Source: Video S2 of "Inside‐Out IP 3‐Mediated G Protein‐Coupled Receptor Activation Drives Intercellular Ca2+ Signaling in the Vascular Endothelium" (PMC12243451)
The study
The authors open rat mesenteric arteries flat, release caged IP3 with light in a chosen group of endothelial cells, image calcium, and test how signals pass between cells.

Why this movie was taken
It tests whether membrane potential in neighbouring cells matters. The endothelium is loaded with Cal520/AM (calcium indicator, brighter when calcium rises) and caged IP3. Left: control. Right: same field while high K+ (134 mM), Ca2+-free solution, meant to depolarise cells, is puffed from a pipette; red is sulforhodamine B in the puffed solution. The red outline appears to mark the puffed region (drawn on both panels) and the yellow circle the photolysis site. Grey is the cell image; any green overlay is probably calcium activity (not stated for the movie). The bath is flowing Ca2+-free solution. Methods give about 30 s baseline before photolysis and 5 Hz per channel; the printed clock runs 0.0 to 117.0 s. Scale bar probably 50 µm, as in the matching figure.

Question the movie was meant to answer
Where and when does calcium change after IP3 release, and does local high K+ make any difference?

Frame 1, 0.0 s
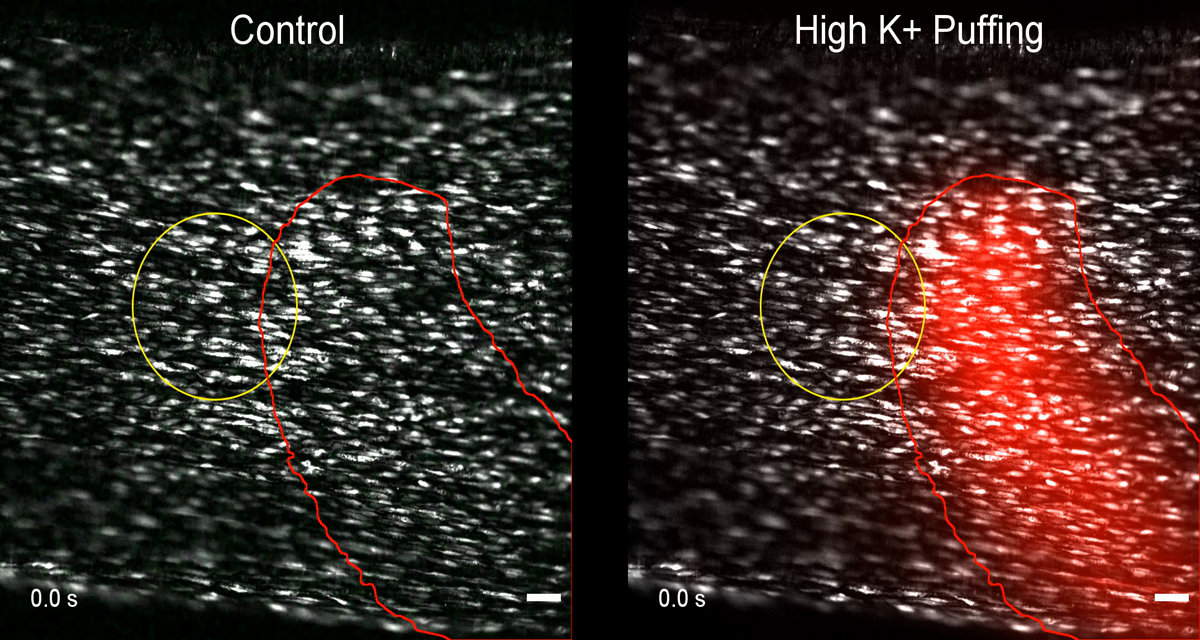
The artery's inner lining is a single sheet of endothelial cells, elongated along what is probably the vessel's flow axis and coupled by gap junctions that can pass current, IP3 and Ca2+. IP3 normally opens receptors on the endoplasmic reticulum and releases stored Ca2+, which in other endothelia opens Ca2+-activated K+ channels and hyperpolarises the cell. That voltage change can spread to neighbours and increase the driving force for Ca2+ entry. Cells can also signal by releasing a messenger that acts on their neighbours' receptors. Here the bath has no Ca2+, so any rise should come mainly from stores. The experiment will uncage IP3 in the circled cells and ask whether cells beyond them respond, and whether depolarising those neighbours blocks or alters that response. With 134 mM K+ outside, the K+ equilibrium potential moves close to zero, so K+ channels can no longer hold the cells negative.

The sheet is at baseline in both panels: no activity overlay stands out inside or around the circle. The cell image is a resting picture, so Ca2+ changes will show only in the overlay. Sulforhodamine B marks the puffed cells, strongest beside the photolysis site and weaker at the outline. The outline overlaps the circle's edge, so some source cells may also be depolarised; voltage itself is not measured here.

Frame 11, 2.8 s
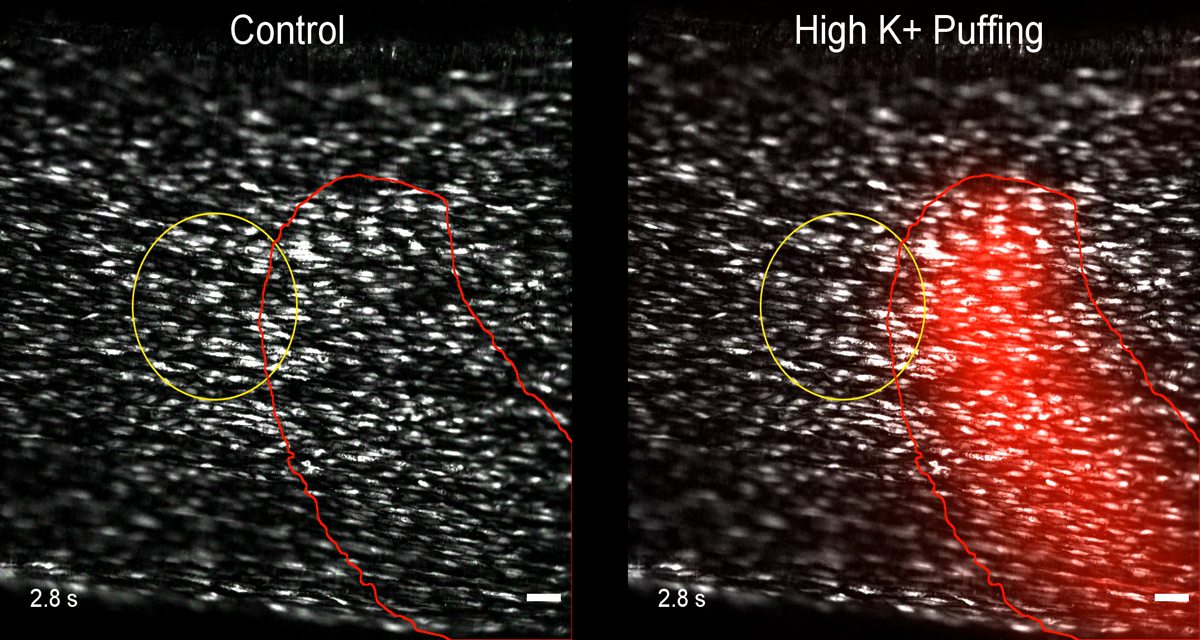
The endothelium stays at rest in both panels, with no sign yet of IP3-evoked release: no cell or cluster in or around the photolysis site gains Cal520 activity. A faint overlay haze drops across the whole control field at once, which fits a background or display offset better than a coordinated fall in Ca2+.

The puffed cells show no visible Ca2+ rise over these seconds. That is expected if depolarisation alone does not open the IP3-gated stores and there is little Ca2+ outside to enter. The sulforhodamine B layer is a still picture, so it shows where the solution reached but not when the puff began or whether it was steady; a brief response at its onset could have been missed. The quiet sheet gives both conditions a similar baseline for judging the coming IP3 release.

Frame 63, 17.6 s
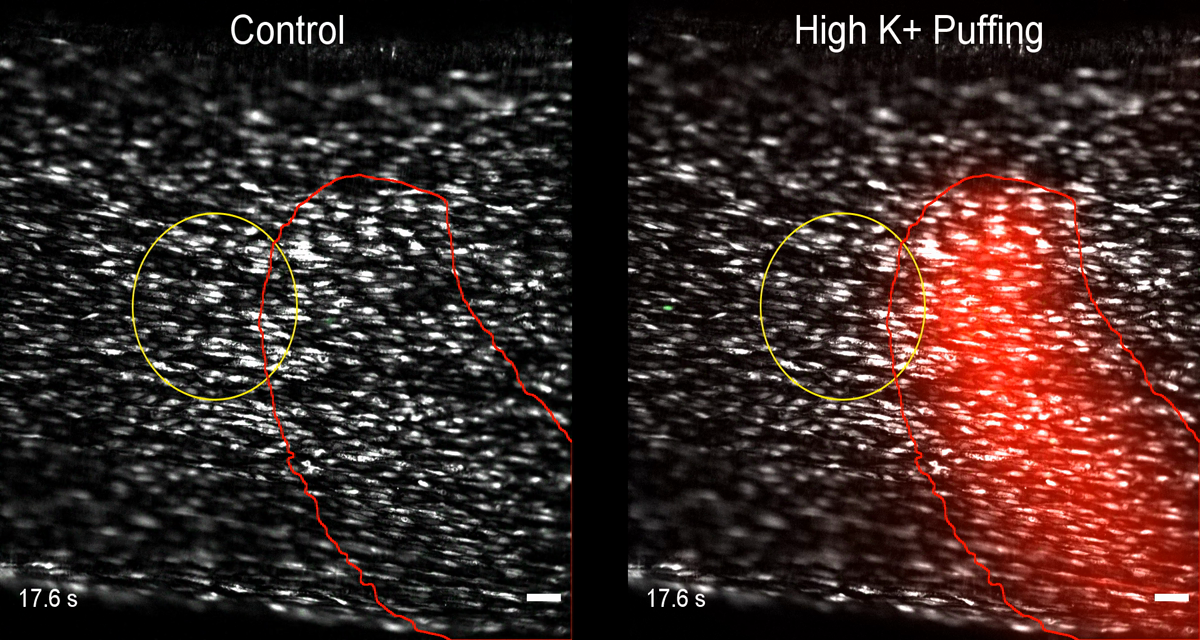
The sheet is still waiting for IP3: no group of cells in the photolysis site has released Ca2+ in either condition. What appears instead is sparse activity, probably spontaneous, at about single-cell scale. In the control, a faint overlay signal appears at about 13.5 s in or near one cell inside the future puff region, and persists at 17.6 s. In the high K+ run, one cell in the unpuffed sheet, on the side of the circle away from the pipette, switches on at about 15.4 s and stays on.

With almost no Ca2+ outside, these signals probably come from the stores, perhaps from IP3 receptors opening at basal IP3 levels, as described in other resting endothelium. Neither has visibly recruited its neighbours, so coupling alone does not turn each small release into a wave. The puffed cells show no clear Ca2+ response, though the dye could hide a weak one. Two isolated events are too few to compare the conditions.

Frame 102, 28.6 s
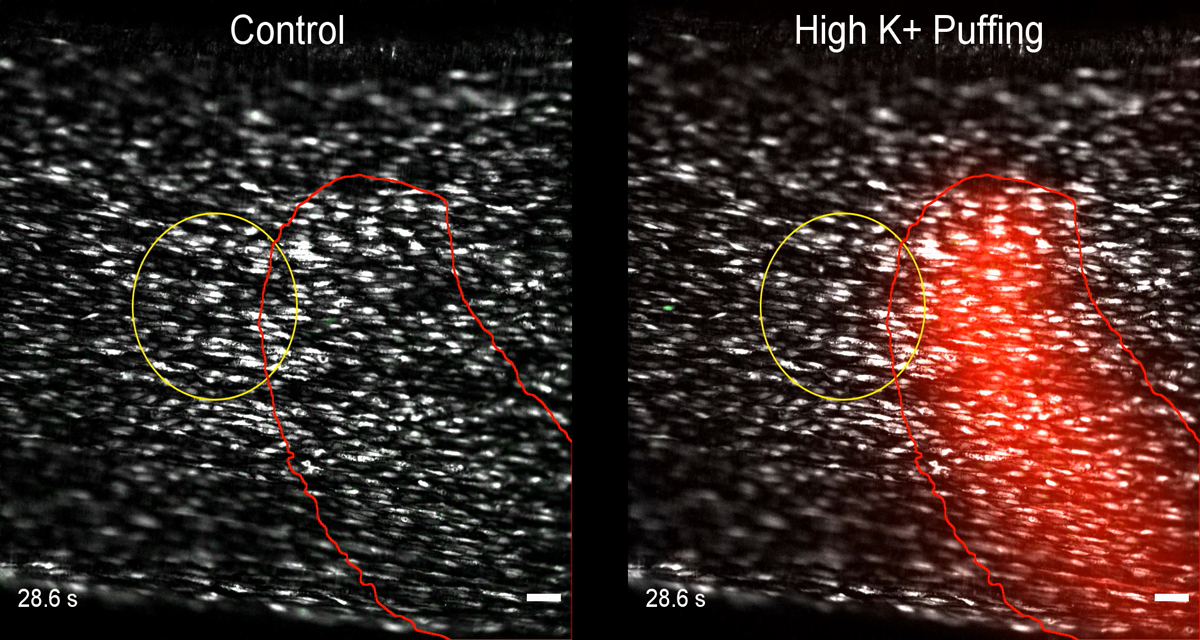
The endothelium has still not responded to IP3 in either condition, so photolysis has probably not happened yet, in line with the roughly 30 s baseline. No cluster of cells in the circle raises Ca2+, and the puffed cells show at most one faint, brief flicker near the upper part of the puff at about 27 to 28.6 s. High K+ has therefore produced no clear store release.

The bright cell outside the puff holds its signal throughout and recruits no neighbours, and the faint control spot also remains. This weakens my earlier reading of brief spontaneous release: without outside Ca2+, pumps would be expected to clear a single release. Repeated release or one poorly regulated cell could sustain it, but so could a small focus or position shift against the overlay's baseline. A faint overlay haze across many control cells at 28.6 s, with no origin or front, also looks more like drift than signalling.

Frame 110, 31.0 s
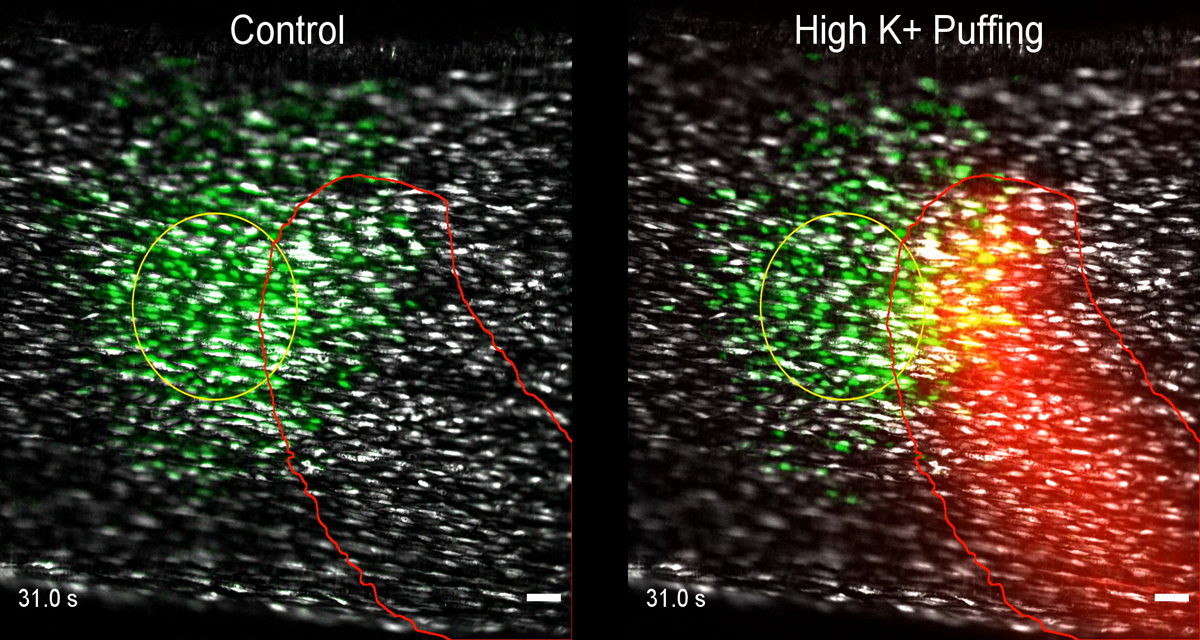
IP3 has now been released, and the endothelium answers by emptying stored Ca2+ into the cytosol in many cells at once. Between 28.6 and 29.0 s on the clock, Cal520 activity appears in nearly all circled cells and about 70 to 180 µm beyond them in both conditions, if the bar is 50 µm. In the study's Video S1, which shows the uncaging light, a bar sweeps the circle for about 1.5 s and stays within it. Such frames may be left out here, so part of the spread could have happened unseen and its speed cannot be read. In Video S3 the response starts near the circle, spreads over 2 to 3 s, and stays close to the circle when Gq/11 proteins are blocked. Stray light is therefore an unlikely main cause; neighbours probably respond to an extracellular messenger that makes them produce their own IP3.

From 29.0 to 29.8 s, new cells join mainly toward the out-of-focus edge beside the outlined region, including puffed cells, while the opposite side already fades. Puffed cells respond to a similar distance as the same region in control, although the unpuffed side responds less in this run. Depolarisation, if achieved, has not blocked this phase. By 31.0 s the outer cells are dimming, probably as pumps clear Ca2+.

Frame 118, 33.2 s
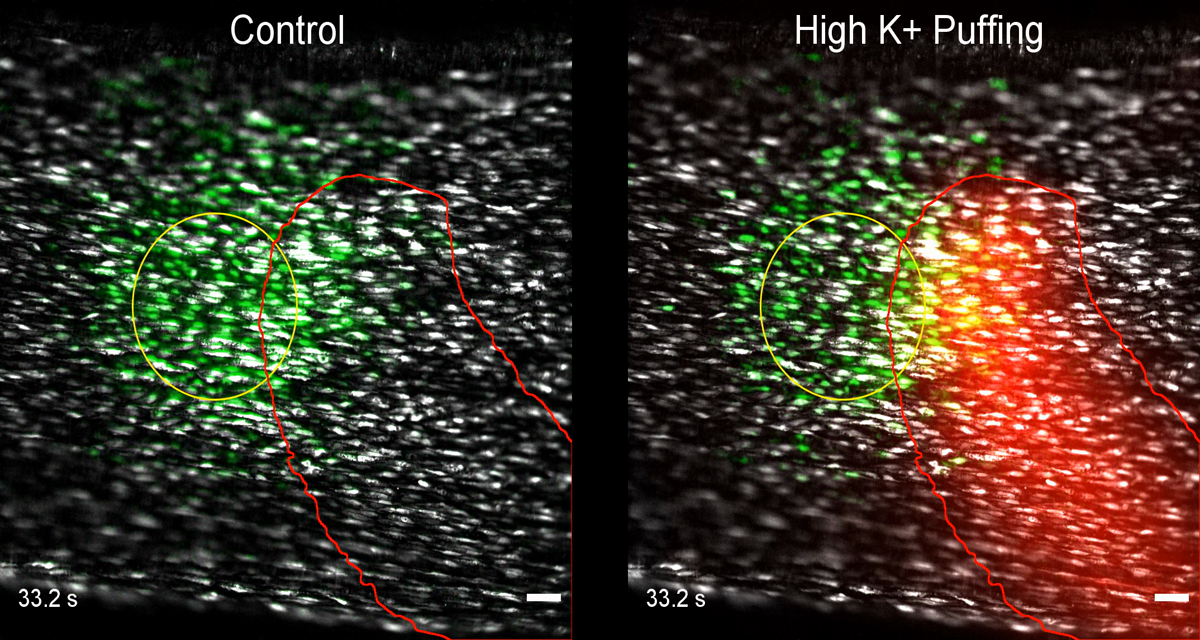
The endothelium is now recovering from the edge inward. Outlying cells lose their Cal520 activity first, while many cells in and next to the photolysis site stay active to 33.2 s. The likely reason is graded IP3: cells with little of it release briefly and then pump Ca2+ back into stores or out of the cell, whereas cells near the source keep their IP3 receptors open longer. No new front travels outward. Some cells beyond the circle fade and then brighten again within 2 to 3 s of their first response, so they are already releasing repeatedly rather than just decaying.

In the high K+ run, the unpuffed part of the circle recovers faster than in control: its signal is down to about 60% of its early level at 33.2 s, against nearly 80%. Puffed cells beside the circle are not faster: they keep about two thirds, much as the same region does in control. High K+ has therefore neither abolished nor clearly shortened the response in the cells it reaches. The faster circle lies mostly outside the puff and may reflect run-to-run differences in uncaging or stores.

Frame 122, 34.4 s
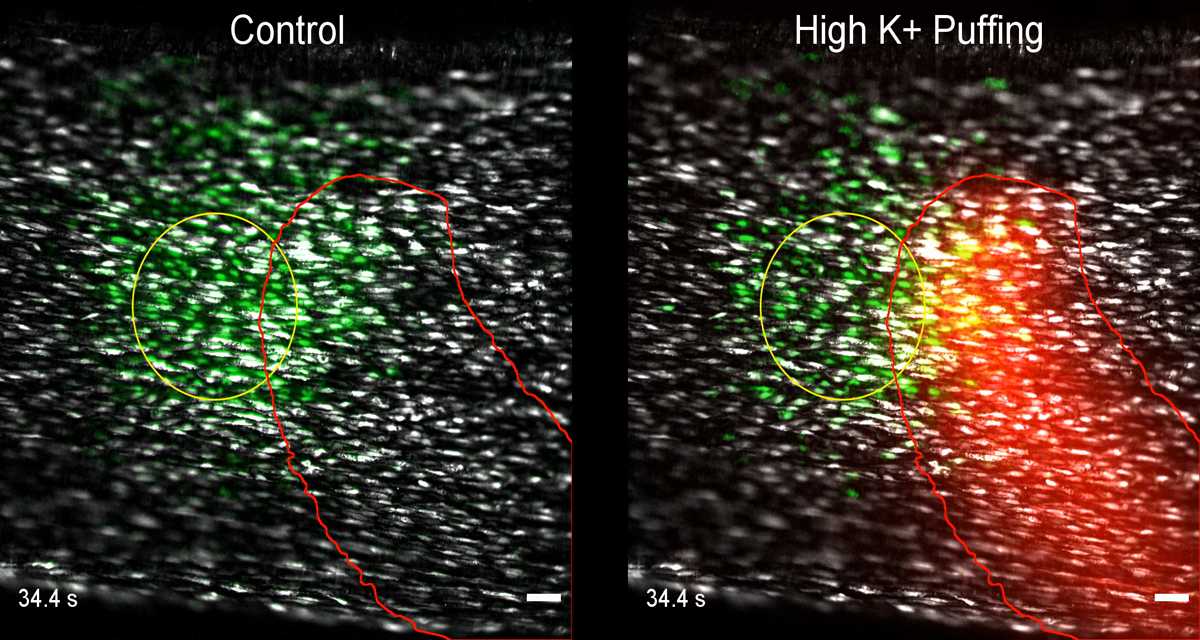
The source cells are now clearing Ca2+ too, while single cells outside the circle release it again. In control, Cal520 activity inside the circle dims gradually but remains in many cells. Individual cells just beyond it brighten instead, including some in the future puff region by 34.0 s and others toward the out-of-focus edge. Recovery is therefore not simply from the edge inward, as I described it earlier.

These cells are scattered rather than joined in a front, and about half of those switching on outside the puff had clearly responded in the first seconds. For them this is a second release, not the late arrival of a signal. Repetitive release is what IP3 receptors do when IP3 stays moderately raised: Ca2+ release shuts them, stores refill, and they open again. The others may be first responders that received little messenger or IP3.

The high K+ run does much the same: the circle fades, single cells light toward both edges, and some cells under sulforhodamine B remain or become active. Depolarisation, if achieved, has not silenced these neighbours, although dye overlap prevents a fair comparison of strength.

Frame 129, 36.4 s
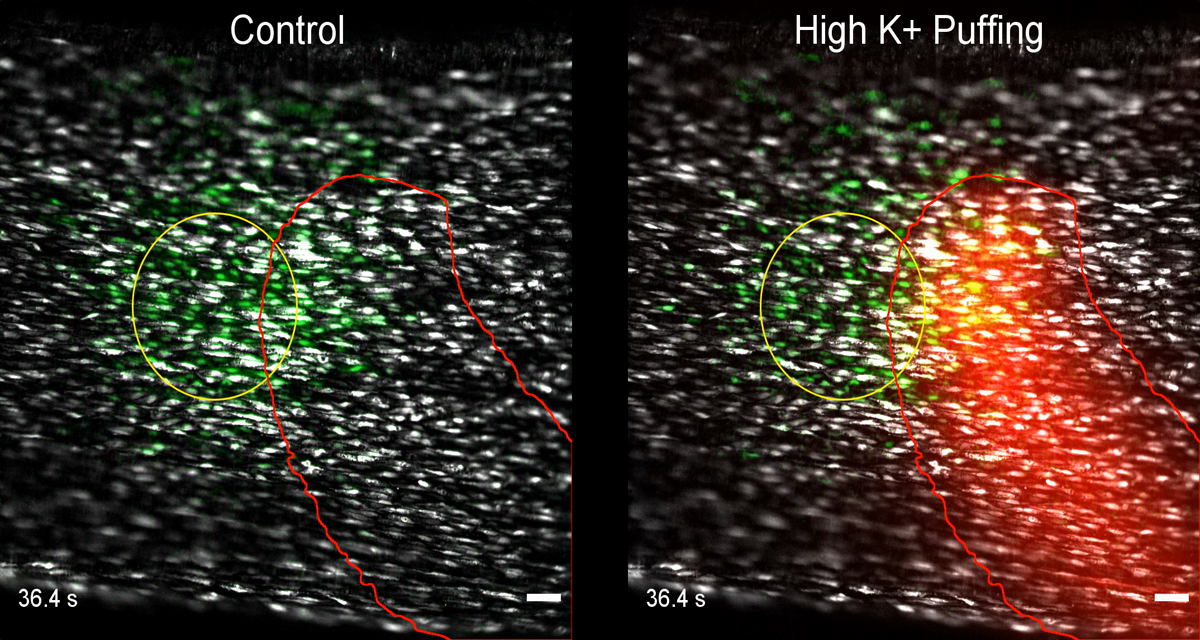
The endothelium is in a slow recovery phase, with Ca2+ removal now outpacing release in most cells. In control, Cal520 activity fades gradually over these 2 s in the circle and in the cells just inside the future puff region, yet many of both stay active. IP3 probably lingers until enzymes break it down, so store release tapers while pumps return Ca2+ to the stores or expel it.

Toward the out-of-focus edge, the patch of active cells breaks up: most dim while a few separate cells brighten. Most cells switching on outside the puff had responded at the start, so they are cycling through further releases, each in its own time and without a front.

With high K+, the circle and edge-side cells also fade, but cells under sulforhodamine B beside the circle hold on: they keep about 55% of their early signal, against about 43% in the same control region. This argues that depolarisation, if achieved, does not stop store release, and may go with slower Ca2+ clearance. The difference is modest, and the overlay drifts upward slightly under the dye.

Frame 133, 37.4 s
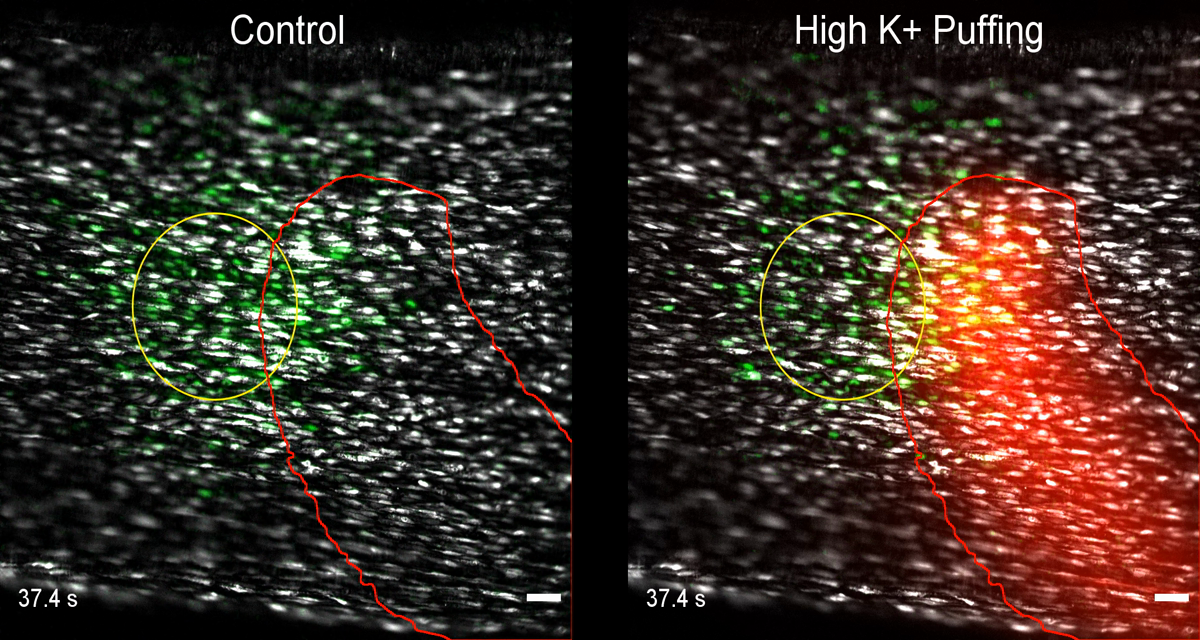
The endothelium keeps clearing Ca2+, while single cells outside the source still release it about 8 s after uncaging. The clearest case, in the high K+ run, is a cell or tight pair just outside the circle on the unpuffed side: Cal520 activity appears there by 37.0 s and strengthens to 37.4 s as nearby source cells fade. This cell responded at 29 s and again at about 32 s, so it is now on its third release, the pattern of a cell oscillating on raised IP3 rather than one slowly filled from the source. A few cells toward the out-of-focus edge also brighten. None starts a visible wave, so each release stays local.

Control shows the same mix of slow fading in the circle and isolated releasing cells, including one or two in the future puff region. What appears to be the same cell beyond the circle also makes its third release there, at about 36.4 s. Under sulforhodamine B, activity declines slightly in the outer cells but persists next to the circle. Repeated release therefore needs no puff, and high K+ does not prevent it.

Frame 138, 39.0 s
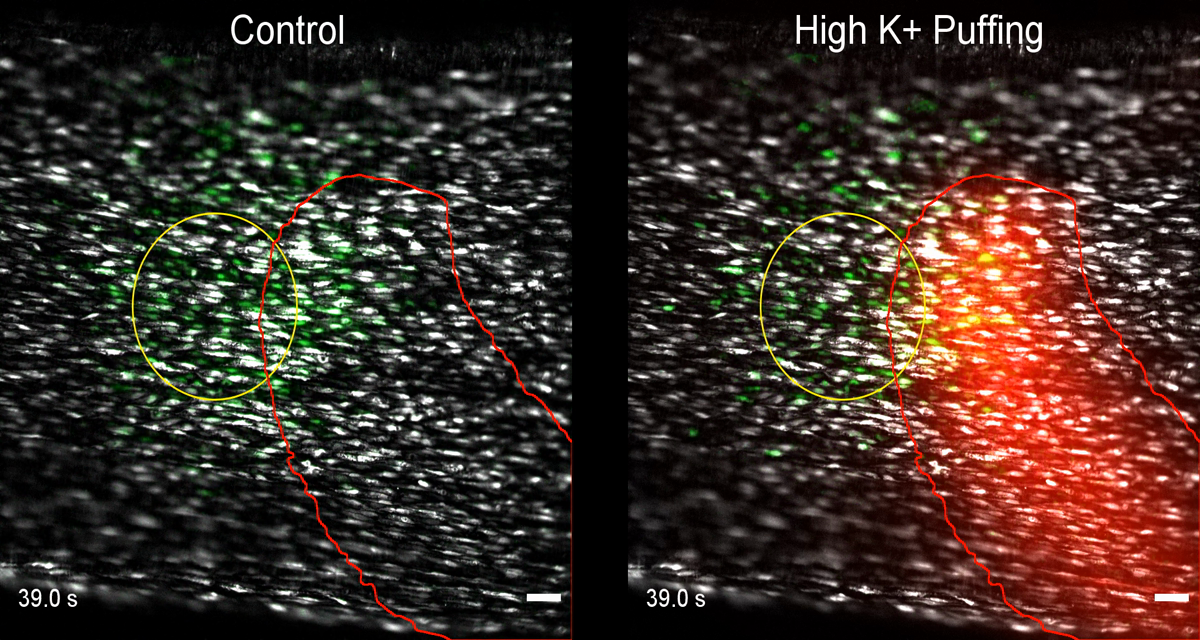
The endothelium continues to recover, and its single-cell releases now look brief. In the high K+ run, the cell or pair just outside the circle on the unpuffed side, which lit at about 37.0 s, has largely faded by 38.6 s. Ca2+ removal in such a cell therefore takes only a second or two, so the slower decline in the circle probably reflects continuing IP3-driven release rather than weak pumps.

Activity also changes hands among outlying cells. Toward the out-of-focus edge, some cells fade in both conditions as others brighten, and in the high K+ run a separate cell beyond the circle becomes active by 39.0 s. With no front linking them, each cell probably follows its own cycle of release, receptor closure and store refilling.

Under sulforhodamine B, activity thins from a broad patch to scattered cells beside the circle. The puffed cells nevertheless retain more activity than the matching control cells, most clearly where the circle meets the outline. Dye overlap and drift make the size of that difference uncertain.

